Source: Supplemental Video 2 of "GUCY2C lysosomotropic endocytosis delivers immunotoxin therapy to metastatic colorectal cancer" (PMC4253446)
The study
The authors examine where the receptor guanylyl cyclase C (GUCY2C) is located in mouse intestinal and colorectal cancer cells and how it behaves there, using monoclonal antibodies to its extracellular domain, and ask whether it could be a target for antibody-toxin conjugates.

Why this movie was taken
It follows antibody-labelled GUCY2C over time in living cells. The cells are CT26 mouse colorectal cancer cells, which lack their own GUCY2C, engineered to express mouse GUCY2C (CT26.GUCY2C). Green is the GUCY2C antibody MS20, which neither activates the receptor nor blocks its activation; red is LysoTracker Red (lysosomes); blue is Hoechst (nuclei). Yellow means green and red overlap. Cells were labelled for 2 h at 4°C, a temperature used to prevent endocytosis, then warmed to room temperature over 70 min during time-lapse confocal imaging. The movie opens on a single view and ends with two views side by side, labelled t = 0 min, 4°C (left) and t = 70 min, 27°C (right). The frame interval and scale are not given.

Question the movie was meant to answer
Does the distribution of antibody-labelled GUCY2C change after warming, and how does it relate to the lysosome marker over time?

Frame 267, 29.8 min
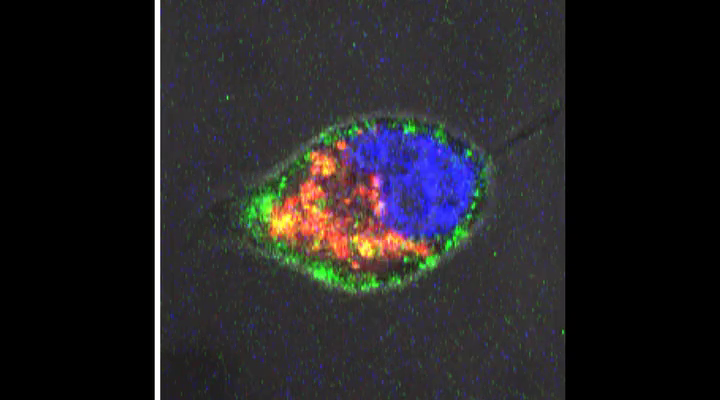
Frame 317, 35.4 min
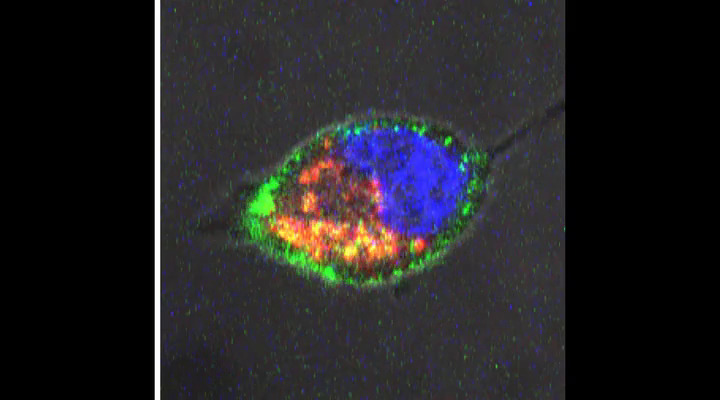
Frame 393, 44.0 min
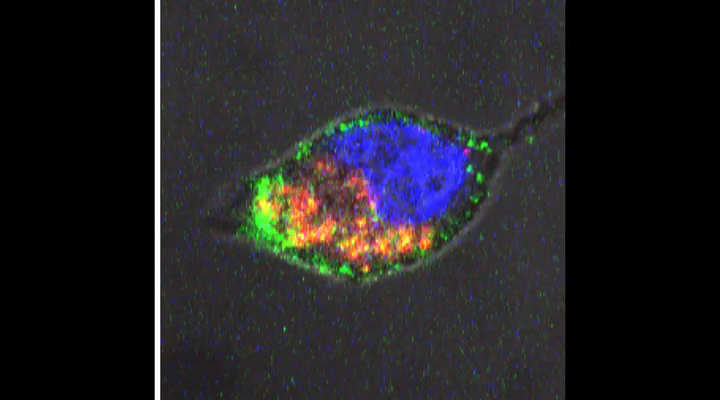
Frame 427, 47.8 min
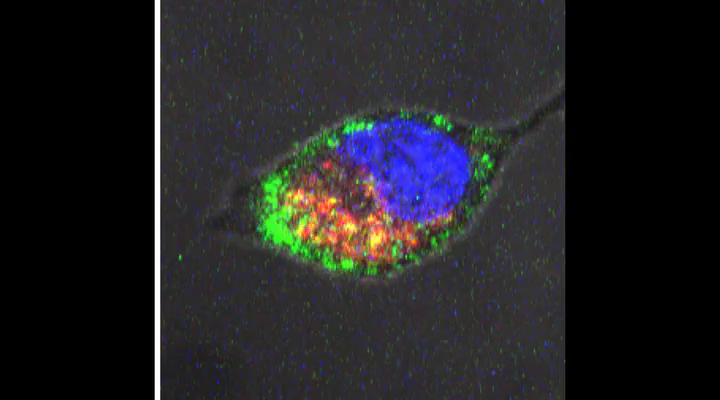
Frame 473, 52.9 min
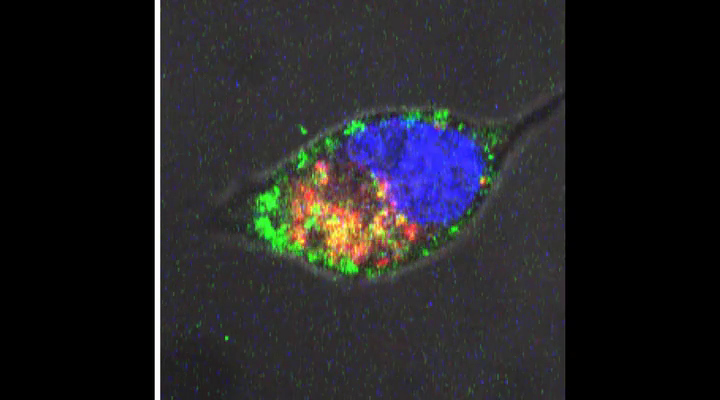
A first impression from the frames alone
Surface GUCY2C polarizes into a cap at the tapered end as the membrane below the nucleus empties. Seen: from about 30 min the rim below the nucleus thins and does not recover, while MS20 at the tapered end gathers into a compact clump, then a crescent that lasts to about 50 min. Internal MS20 does not rise to match and the cap carries little LysoTracker. Inference: lateral transport of crosslinked receptor (capping) or preferential retention at one pole. Either would compete with internalization and limit toxin delivery. Membrane folding and section tilt remain possible.

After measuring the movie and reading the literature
Labelled receptor bunches up at cell's tapered end
In the one tumour cell filmed, antibody-tagged receptor thins along much of the cell edge after warming and bunches into a dense clump at the tapered end, most likely because label already there is packed together; no stream of receptor from under the nucleus could be shown.

This concerns one cell, in one optical plane, in one movie. No membrane dye, z-stack, surface strip or second cell is available, so the cause of what is seen is untested.

The movie follows antibody-tagged GUCY2C as a colorectal tumour cell warms. The first reader saw the membrane below the nucleus empty while label gathered into a cap at the tapered end, and suspected capping or retention at one pole.

The visible change is real. The rim below the nucleus is strong until about 30 min, then loses over half its peak brightness by 45-50 min without lasting recovery. The outer rim at the tapered end brightens from about 55 to 81-93 between 35 and 56 min. The clump carries little LysoTracker, becomes a crescent and later breaks into blobs.

A shift of label to one pole is not established. Measured from the nucleus, the end's share of the green falls early and then stays flat (33% at 25-30 min, 35% at 45-50). Measured from the cell centre, it recovers from 25% to 32%, still below its 35% start. What changes more clearly is packing: a similar amount occupies about 70% of its starting area, and the protrusion beyond empties before partly refilling. Nor is rim loss special to the region below the nucleus; the bottom and upper left also thin.

Movement along the rim towards the tip was not detected. The test recovered imposed movement only coarsely, so slow or diffuse transport remains possible. Local endocytosis is the paper's own process, but its proof here is weak: label just under the failing rim rose, yet it had been as high before, and it follows lysosomes moving in and out. Cell-wide internal label rose before the clump and did not rise with it, as the reader said.

The best reading, about even odds, is compaction of label already near the tip while the rim loses label elsewhere. Capping keeps about one chance in five: the Methods apply primary then secondary antibody in the cold, which is expected to crosslink the receptor. Tilt, focus or cell movement probably contribute.

The paper describes only uptake, and its figures show no consistent polar crescent. Its fixed cells have bright process tips. The nearest paper opened, PMC1950497, already reports antibody-driven caps beside clathrin uptake in HEp-2 carcinoma cells. What remains is one unreplicated instance and a caveat about crosslinked label.

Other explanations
Capping of crosslinked receptor by lateral transport, about 0.2. For: Methods say time-lapse cells received primary then secondary antibody at 4 C, so crosslinking is expected (inference); rim loss and clump growth overlap in time, though totals are only weakly anticorrelated (r = -0.28; -0.32 for smoothed changes); cell-centre boundaries give a gain. Against: no consistent tipward drift of the rim pattern. At 25-40 min +0.63, -0.10, +0.35 degrees/min in three arcs (negative = tipward); other windows gave -0.08 to -0.55, small and partly tipward. Imposed -1 and -2 read as -0.66 to -2.25 and -1.64 to -2.08, so the test is coarse and slow or diffuse transport stays possible. The bottom bright streak moved 220 -> 239 degrees, away from the tip. Nucleus-based boundaries give no gain.
Section tilt, focus change or cell movement, about 0.2, probably contributing. For: boundary dependence; bottom transmitted edge 76 -> 63-65 and below-nucleus edge 79 -> 69-72; cell centre moves about 30 px left, then right. Against as sole cause: nuclear area steady after the first minutes, upper-left and top edges keep contrast.
Retention at one pole, about 0.1: fits the tip outlasting the rest, not the brightening.
Bleaching or display scaling alone: total green falls about 20% from its peak and cannot brighten one end.

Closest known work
Nearest opened: PMC1950497 (passages). Polyclonal IgG on RSV-infected HEp-2 carcinoma cells takes viral antigen from rim to patches (10 min) to caps (20 min), with clathrin-dependent uptake over 1 h. Same: antibody-driven redistribution and uptake in an epithelial tumour line. Differs: viral antigen, polyclonal antibody, scoring of at least 100 cells per assay. Left as new: only that a clump of GUCY2C label forms in one live CT26 cell; capping itself is not shown here.
PMC4253446 (opened): source; same cell type and antibody, no polar clump reported.
PMC2009539 (not opened, opening lines only): antigen capping in mouse leukaemia cells. PMC7097966 (not opened, opening lines only): crosslinking drives HER2/HER3 endocytosis.
No GUCY2C capping paper was found in seven searches, which match titles and abstracts only.

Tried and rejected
Splices: 120 unique images, no jump in the 30-50 min window. LysoTracker bleed-through as source of the clump: rejected, red falls as green rises. Bleaching as sole cause of rim loss: rejected. Rim flow: not detected, but the control is coarse, so absence is not proved. Below-nucleus label as sole source of the clump: that sector lost about 4 units while the angular tip sector gained about 9 (25-30 to 45-50 min), though that gain is boundary-dependent. My own first claim that the layer under the rim gains about half of what the rim loses as evidence of endocytosis: withdrawn after a check, because that layer was as bright at 15-20 min and follows lysosome position.

